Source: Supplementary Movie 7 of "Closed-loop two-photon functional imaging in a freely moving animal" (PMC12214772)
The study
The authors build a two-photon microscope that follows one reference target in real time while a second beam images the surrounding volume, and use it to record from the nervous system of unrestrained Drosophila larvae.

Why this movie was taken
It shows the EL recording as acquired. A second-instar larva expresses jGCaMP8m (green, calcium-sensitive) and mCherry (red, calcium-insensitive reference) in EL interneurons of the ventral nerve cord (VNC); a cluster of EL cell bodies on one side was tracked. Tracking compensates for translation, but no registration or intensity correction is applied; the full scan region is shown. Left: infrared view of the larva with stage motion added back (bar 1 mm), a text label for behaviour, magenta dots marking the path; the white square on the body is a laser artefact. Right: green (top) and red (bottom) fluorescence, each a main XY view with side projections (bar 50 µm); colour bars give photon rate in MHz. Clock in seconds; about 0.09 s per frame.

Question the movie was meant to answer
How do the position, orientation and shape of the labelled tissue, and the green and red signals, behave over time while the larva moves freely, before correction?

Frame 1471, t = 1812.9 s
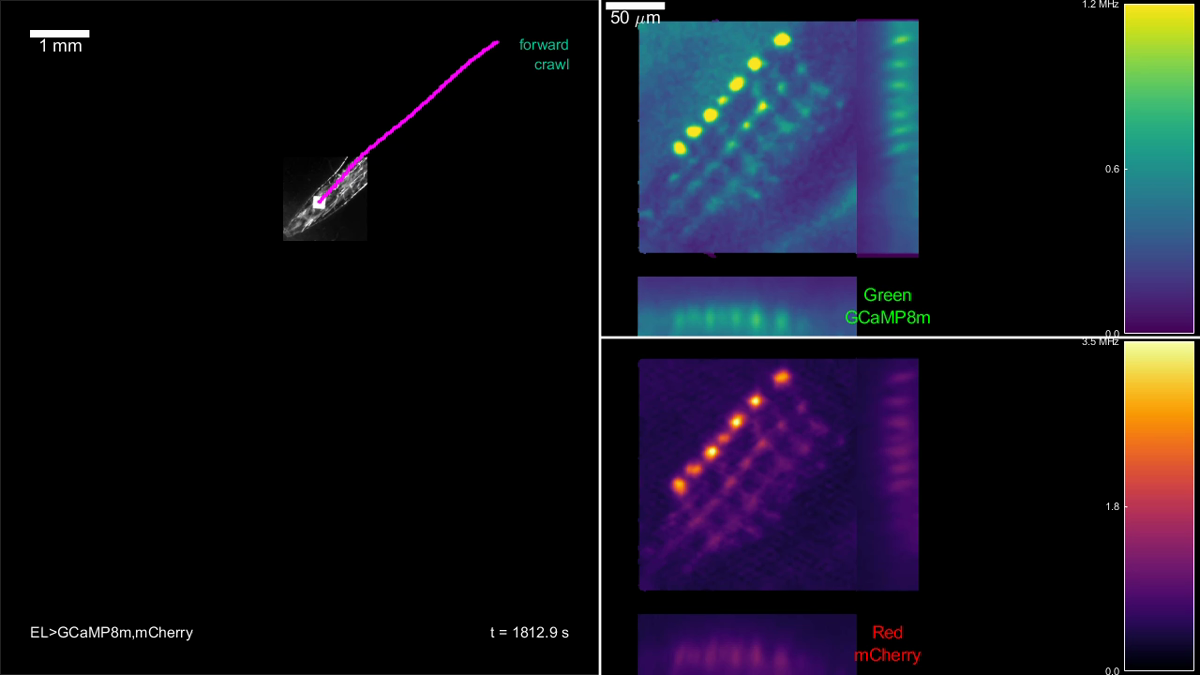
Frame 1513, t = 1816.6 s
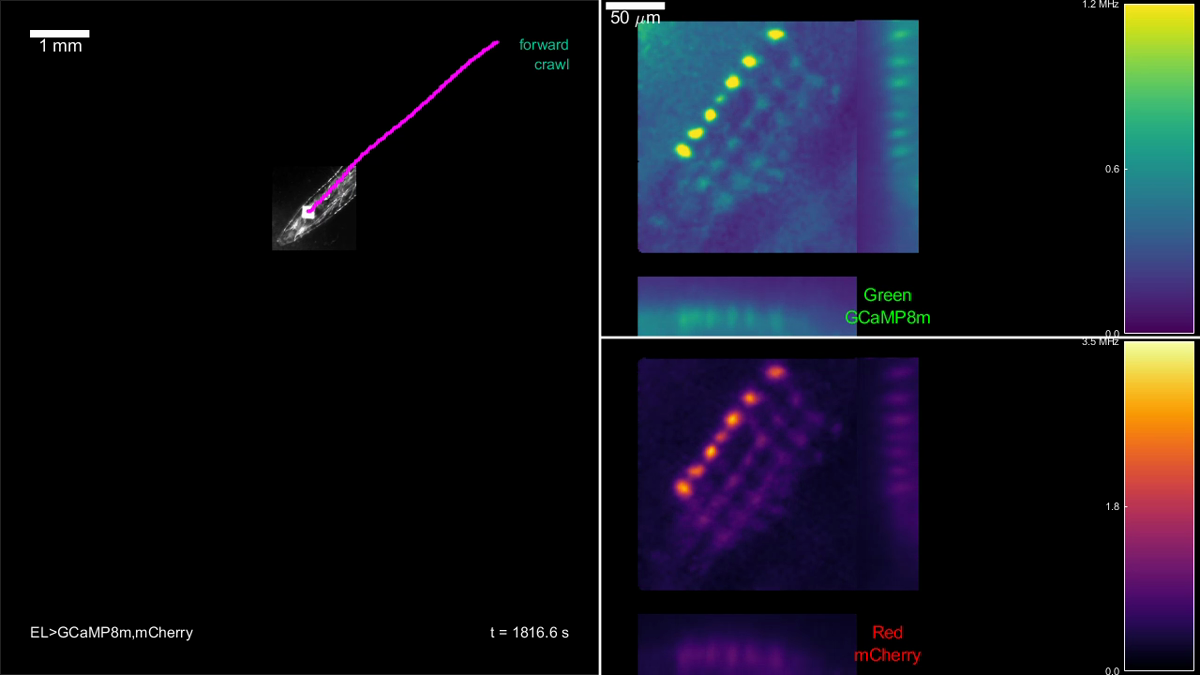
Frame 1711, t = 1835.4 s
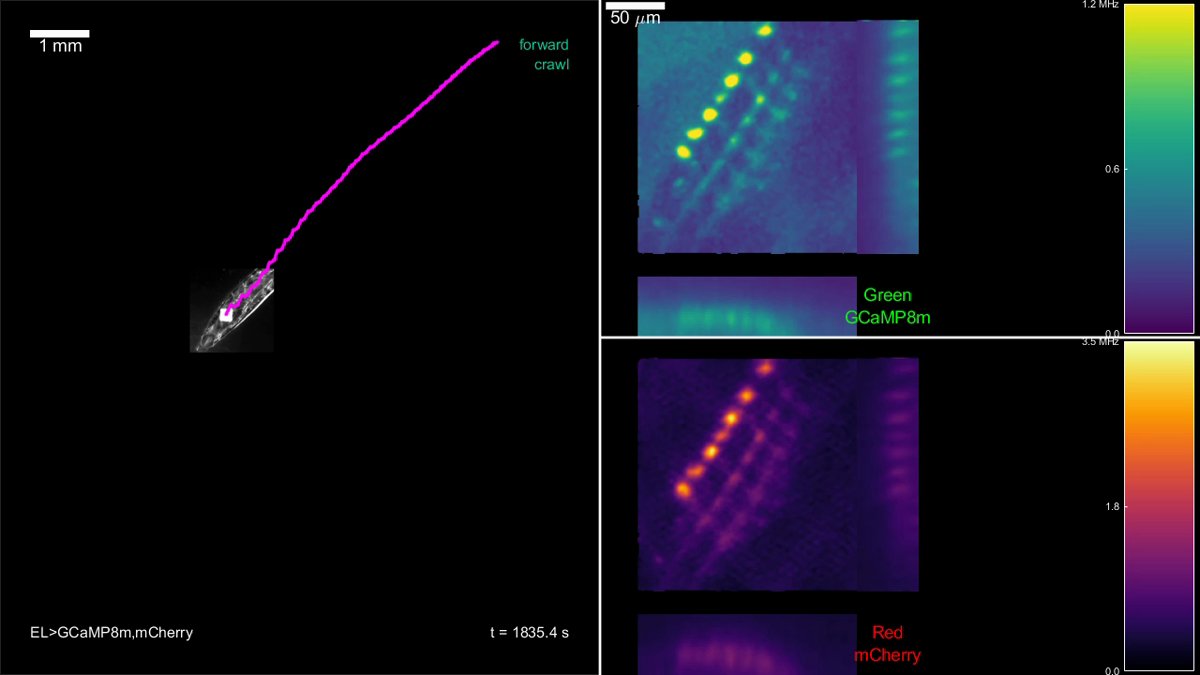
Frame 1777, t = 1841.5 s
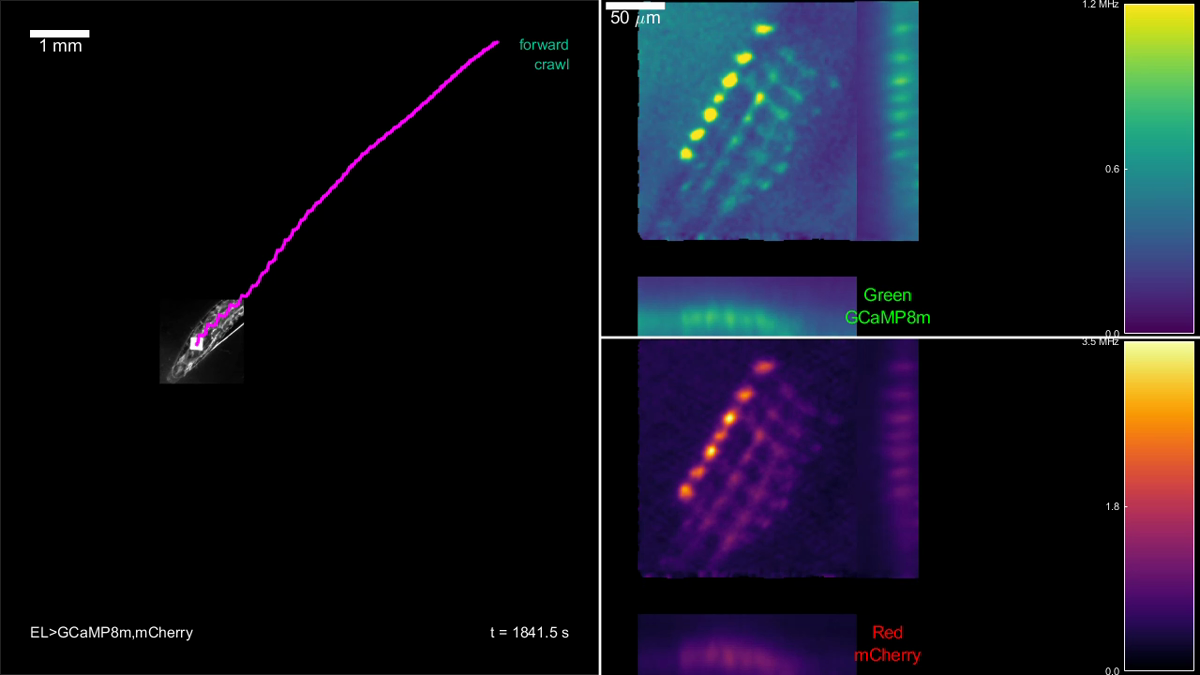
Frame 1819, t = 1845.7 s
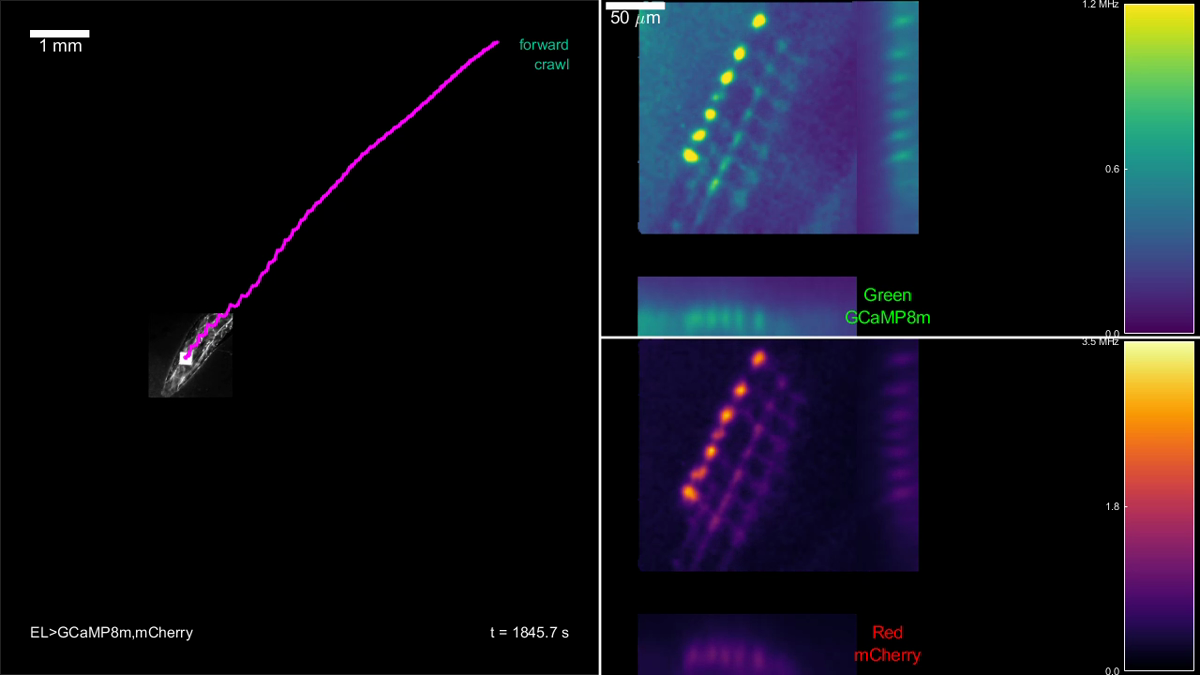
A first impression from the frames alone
The track changes from smooth to a staircase, with a sideways step in each stride. The drawn path is nearly smooth for most of the movie. The stretch laid down at about 1834-1848 s is a clear staircase, which becomes obvious in the sheets from frame 1856. A forward surge and pause alone would give uneven spacing along a line, so the steps imply sideways motion of the cord or body within each stride. The row also steepens briefly by about 4 degrees at 1838.1-1838.6 s. Inference: left-right contraction becomes unequal or mistimed in this gait, or the cord swings inside the body. In other work ELs help keep left and right contractions balanced, so this is a useful window for testing bilateral EL activity, but the movie shows no causal link.

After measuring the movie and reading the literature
A crawling larva's nerve cord briefly zigzags
For about ten seconds in one recording, a crawling fly larva's nerve cord surged along its own axis and shifted to one side between surges, drawing a staircase track; the cause is not established, but the animal was bent and travelling off the direction its cord pointed.

The cause of this staircase was not settled. Left-right contraction, left-right EL activity and phase against the calcium wave were not measured, and the test of whether the body moves with the cord came out mixed.

What is seen: a larva crawls by tail-to-head waves, and its nerve cord jumps forward once per stride. In this one recording, sideways scatter of the tracked cells rises from about 5 µm at 1800-1820 s to 15 µm at 1834-1848 s, then falls and partly returns at 1890-1910 s. The change is graded. Smoothness before about 1770 s is uninformative, because the drawn dot hides wiggles when strides are short.

Sideways motion falls in the slow part of the stride: 16.9 px against 2.2 px in the staircase, on an infrared clock. The sign agrees in 6 of 6 windows, with p < 0.02 in 4; the circular-shift test in the staircase is weak (15 of 25). Fast steps lie along the EL row in 6 of 6 windows, partly by construction. The reported 4 degree tilt is within scatter.

A stage artefact is unlikely. The stage does swing, but a bright edge placed by stage offset jitters 0.27 px against 1.07 px for the cell, and a background filament stays nearly fixed. A beam-offset error is not excluded.

My preferred reading, at about even odds, is that a bent larva travels in a direction its cord does not point, so the cord lunges along one axis and is carried along another. 3 of 3 windows more than 10 degrees off axis have a large wiggle, against 1 of 23 others, a split made after the fact. The animal is visibly bent, and its heading matches a straight bright edge that is lost as the staircase fades.

Much speaks against certainty. Only 1 of 3 rear windows clearly follows the cell, and it contains the edge; the other flank does not follow. Head and front tissue shift sideways in the fast phase instead. Across 26 windows the correlation with signed crab angle is weak, and speed does better. The weaker second staircase has little offset in longer windows. Swing of the cord inside the body is therefore a serious rival, and unequal contraction remains untested.

Neither of 2 other measurable forward-crawl recordings shows a sustained staircase. Fig. 4 and the passages read do not discuss it. Stride-linked turning is already described (PMC13480992), as is lateral oscillation (PMC5117870). What remains new is one episode seen at the cord, in one animal.

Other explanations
1. Cord swing inside the body (about 30%). For: head and front tissue do not share the cell's slow-phase shift, and one rear flank does not follow. Against: the other rear flank follows with slope 1.10. A mixture with the best explanation is plausible.

2. Stage or tracker artefact (about 10%). For: the stage moves laterally more than the cell (SD 1.70 vs 1.01 px, r 0.89). Against: the bright edge, placed by stage offset only, jitters 0.27 px against 1.07 (cell) and 1.61 (stage), slope 0.02 on the stage (n 22 frames); a background filament stays within about 1-2 px over frames 1726-1786 while the stage advances. An error in the beam offset is not excluded. Background block matching was not a valid control.

3. Unequal or mistimed left-right contraction, perhaps EL-related (about 10%). Not tested: no contraction or bilateral EL measurement was made. It could also cause the bend, so it is not excluded.

4. Speed alone: speed correlates with wiggle (rho 0.51), but 119 µm/s at 1825 s went with 7.9 µm and 112 µm/s at 1835 s with 18.3 µm, so speed is not sufficient.

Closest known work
PMC13480992 (opened, passages; nearest): turning is coupled to stride phase, peaking early in the stride, and forward motion realigns the rear segment. Same: lateral behaviour tied to stride phase. Differs: body angular velocity, not cord translation.

PMC5117870 (opened, passages): alternating lateral oscillation of the anterior body during crawling, and peristalsis bringing the rear toward the front's axis. Differs: it alternates sides and is reported as decoupled from peristalsis; here the shift is to one side.

PMC6636753 (opened, passages): model in which symmetric muscle drive couples axial and transverse motion; supports a non-neural route but has no cord tracking.

PMC8856706 (abstract opening only): Even-skipped in EL circuit assembly; not a test.

What is left as new: one episode, in one animal, of a per-stride one-sided displacement measured at the nerve cord.

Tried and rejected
A check failed on a script error. Square tracking in a check was corrupted in some frames and replaced. Frame 2711 is out of order (clock 1910.4 s after 1928.6 s), so the a check path ends near 1910 s; a check used frame 2706. Background block matching locked partly on crop-fixed shading and is not used. The filament has false or uncertain matches at frames 1711-1721 and 1796. The rear window in a check gave r 0.87, slope 1.07 but risked crop-edge contamination; redone in a check it fell to r 0.51, slope 0.71. The body-bend measure in a check was contaminated and is not evidence. Row angles after about 1907 s are unreliable. Not tested: left-right EL ratio, left-right contraction, phase against the calcium wave.

